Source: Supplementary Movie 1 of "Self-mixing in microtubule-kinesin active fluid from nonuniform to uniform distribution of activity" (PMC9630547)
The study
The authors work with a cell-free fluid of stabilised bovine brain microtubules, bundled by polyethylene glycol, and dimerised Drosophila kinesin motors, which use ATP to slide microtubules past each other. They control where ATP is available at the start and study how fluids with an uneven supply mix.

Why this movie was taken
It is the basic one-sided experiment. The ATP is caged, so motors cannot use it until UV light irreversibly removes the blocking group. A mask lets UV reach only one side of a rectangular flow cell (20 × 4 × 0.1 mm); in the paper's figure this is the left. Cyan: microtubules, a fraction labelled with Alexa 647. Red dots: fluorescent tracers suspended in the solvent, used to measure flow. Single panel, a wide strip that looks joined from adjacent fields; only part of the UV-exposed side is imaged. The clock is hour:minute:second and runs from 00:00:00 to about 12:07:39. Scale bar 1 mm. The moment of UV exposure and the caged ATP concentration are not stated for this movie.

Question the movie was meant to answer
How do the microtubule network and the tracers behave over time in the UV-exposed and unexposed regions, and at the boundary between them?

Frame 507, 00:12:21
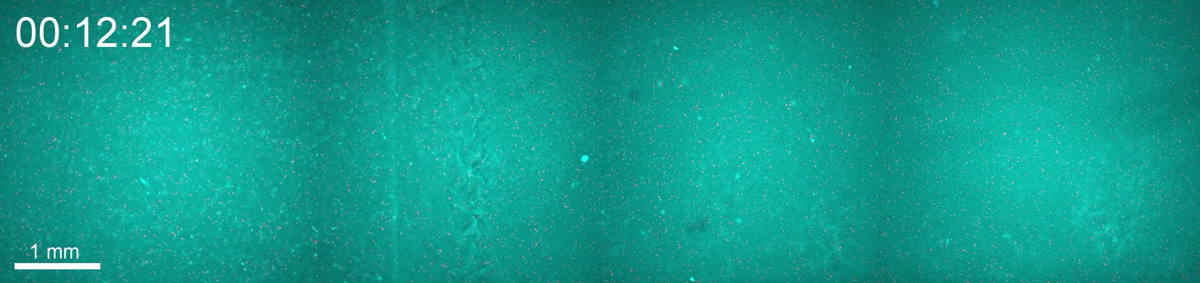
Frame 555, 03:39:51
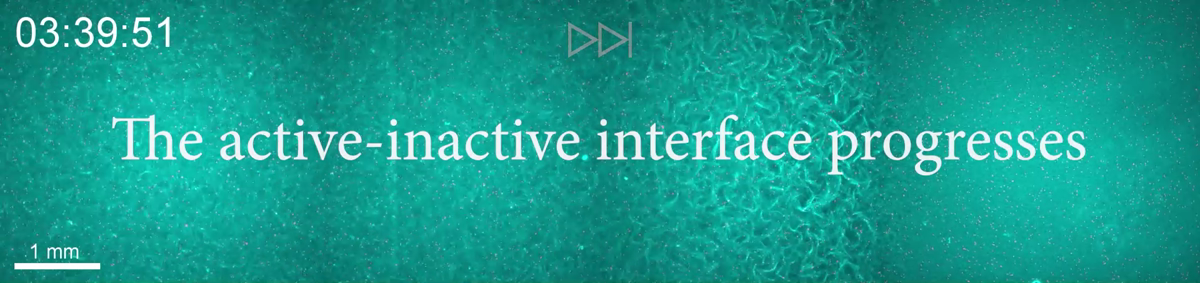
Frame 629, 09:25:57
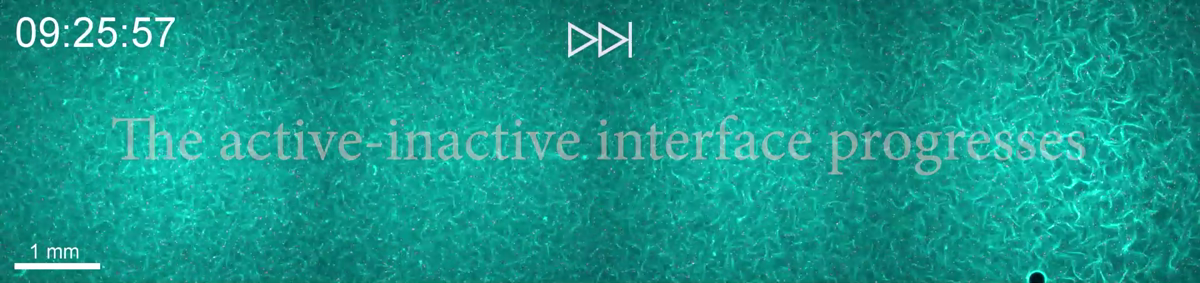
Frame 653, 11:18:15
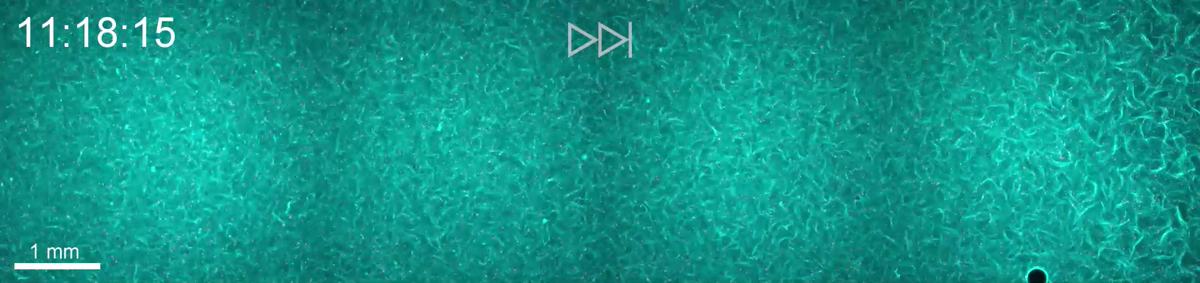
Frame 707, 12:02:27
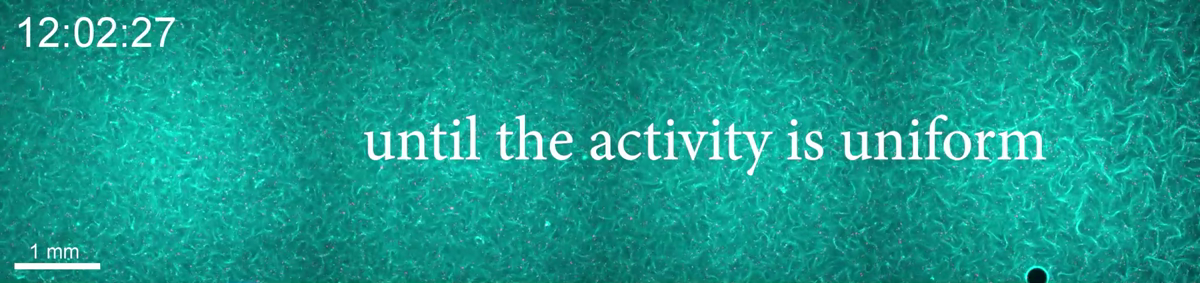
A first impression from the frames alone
The coarse band widens as the front slows, which argues against a fixed bundle lifetime. Seen: the band grows from about 0.9 mm to over 2 mm by 03:40 and about 3 mm by 09:26, while the front slows from about 0.8 to 0.13 µm/s. Inference: if long bundles simply took a fixed time to break up after the front passed, band width would be speed times lifetime and should shrink as the front slows. Widening instead fits the two sides of the band marking two ATP levels on a spreading diffusion profile, so both should advance as the square root of time. The band would then be a visible ruler of the ATP gradient, although late general coarsening blurs its trailing side.

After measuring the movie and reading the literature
Coarse band widens, then stalls behind the front
In one recording, the band of high-contrast microtubule bundles behind the advancing edge of activity widens for about 3.5 hours and then nearly stops; a fixed bundle lifetime fails, and one ATP level alone fits its rear edge less well than an ATP level followed by a lag of 0.5 to 1 hour.

When ATP diffuses into an unfuelled microtubule-kinesin gel, a band of bright, bent bundles appears behind the edge of activity. The first reader said the band widens while the edge slows, so bundles cannot have a fixed lifetime, and proposed that its two sides mark two ATP levels that both advance as the square root of time. I could test this in one movie only. There is no ATP sensor, the ATP dose is unknown and flow cannot be measured during the fast-forward, so the cause is inferred.

Seen: the front obeys a square-root law (exponent 0.49-0.51 in 4 of 4 definitions). The band widens from 1.2 to 1.9 mm in 3.5 hours, and early widening appears in 24 of 24 trailing-edge definitions. It then stalls: width does not grow between 3-4 h and 6 h in 21 of 24. The reported 3 mm was not confirmed, because interior contrast doubles and inflates absolute widths and the front leaves the field at about 9 h. Bundle length did not differ clearly from the zone behind, so 'coarse' here means high contrast.

A fixed lifetime fails. The delay between front and trailing side rises from 1.25 to 3.9 h across 12 positions, and a constant delay misses by at least 0.60 mm in 24 of 24 definitions.

Two plain ATP levels are only a partial answer. Profiles collapse better on x/√t than on time since arrival in 24 of 24 tests, and ATP contours give the late widths well. But the trailing exponent exceeds 0.5 in 24 of 24, width over √t halves, peak contrast rises fourfold, and regions at the same fraction of bulk speed have contrast 0.033 at 10 min and 0.096 at 12 h.

Adding a lag of 0.5-1.0 h to an ATP contour cuts the trailing-side error from 0.19-0.41 to 0.08-0.22 mm, at the cost of one parameter. Fixed accumulated motor sliding beats the plain contour in 20 of 24 definitions but loses to contour plus lag in 17 to 22 of 24, and it predicts steady widening rather than a stall. It stays possible, not preferred.

A lag fits the source paper's own idea: Supplementary Fig. 7e shows flow trailing the speed expected from ATP, attributed to melting of the gel. The paper also notes that interface width changes. What remains new is the measured behaviour of the texture band. The checkerboard movie shows contrast rising everywhere but cannot test the width law.

A decisive test would repeat this at known ATP doses with an ATP sensor and continuous flow tracking.

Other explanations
1. Fixed bundle lifetime: came out against. Best constant delay after the front contour misses by 0.60-0.73 mm in 24 of 24 definitions; the measured delay triples. Under 3%.
2. Two fixed ATP levels with no lag (the reader's). For: x/√t collapses profiles better than time since arrival in 24 of 24 tests and better than distance behind the front in 18 of 24 (1 tie, 5 lower); a pair of ATP contours gives the late widths well (1.75 and 2.12 mm vs 1.76 and 2.12 at 6 and 8.4 h), a check. Against: it underpredicts early widths (0.58 and 0.90 vs 1.20 and 1.53 mm; smoothing of about 0.3 mm inflates some of this); exponent above 0.5 in 24 of 24; fourfold peak rise; at about 0.38 of bulk speed contrast is 0.033 at 10 min but 0.096 at 12 h (only two time windows). About 20%.
3. Fixed accumulated motor sliding. For: one fitted level, beats the ATP contour alone in 20 of 24 definitions at each of three assumed ATP doses. Against: loses to ATP + lag in 17, 19 and 22 of 24 at 0.5, 2 and 8 mM, though with one parameter fewer; predicts steady widening to 2.3-2.4 mm instead of a plateau and early widths too small at most doses; its local exponents (0.75, 0.66, 0.64) do not match the data (0.59, 0.74, 0.56) and it misses early times by 0.2 mm; the bootstrap difference from the ATP contour just touches zero. About 15%.
4. Edge definition and moving background: explains the large late widths, not the early widening seen in 24 of 24.
5. Focus, shading or seams: contrast is divided by local mean and is near zero before the front arrives; position-dependent focus could still add to the rising peak. Not tested. About 10% as a main cause.
6. Hidden ageing of the waiting gel: no contrast change before arrival, but crosslinking is invisible here. Not excluded.

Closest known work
PMC9630547 (source, opened in passages) is nearest: same experiment, √t front, interface whose width changes, and a melting lag. Left as new: only the measured texture band (early widening, stall, trailing exponent about 0.62) in one movie.
PMC9617906 (opened, passages): kinesin-microtubule gels stiffened or fluidised by motors depending on ATP, with an instability switch near 5 µM. Same crosslinking physics; no moving ATP front in the passages read.
PMC10165807 (search opening only): light patterning of extensile stress; not ATP diffusion.
PMC13228258 (search opening only): ATP gradients measured with a reporter around motor-microtubule asters; different structure, but the sensor needed here.

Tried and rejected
Bundle length by skeletons and correlation length did not separate the band from the zone behind it. The rms/gradient and coarse/fine ratios barely change once active. D = 300 and 700 µm²/s fit the front worse than 140 (0.21 and 0.61 vs 0.09 mm). My first preference, fixed sliding as the best single rule, was lowered after the extra comparison in a check. A first flow script failed and was rewritten. Also seen: at 12 h the far right of the field flows at about 0.3 of bulk speed, so 'uniform' is premature for this field.

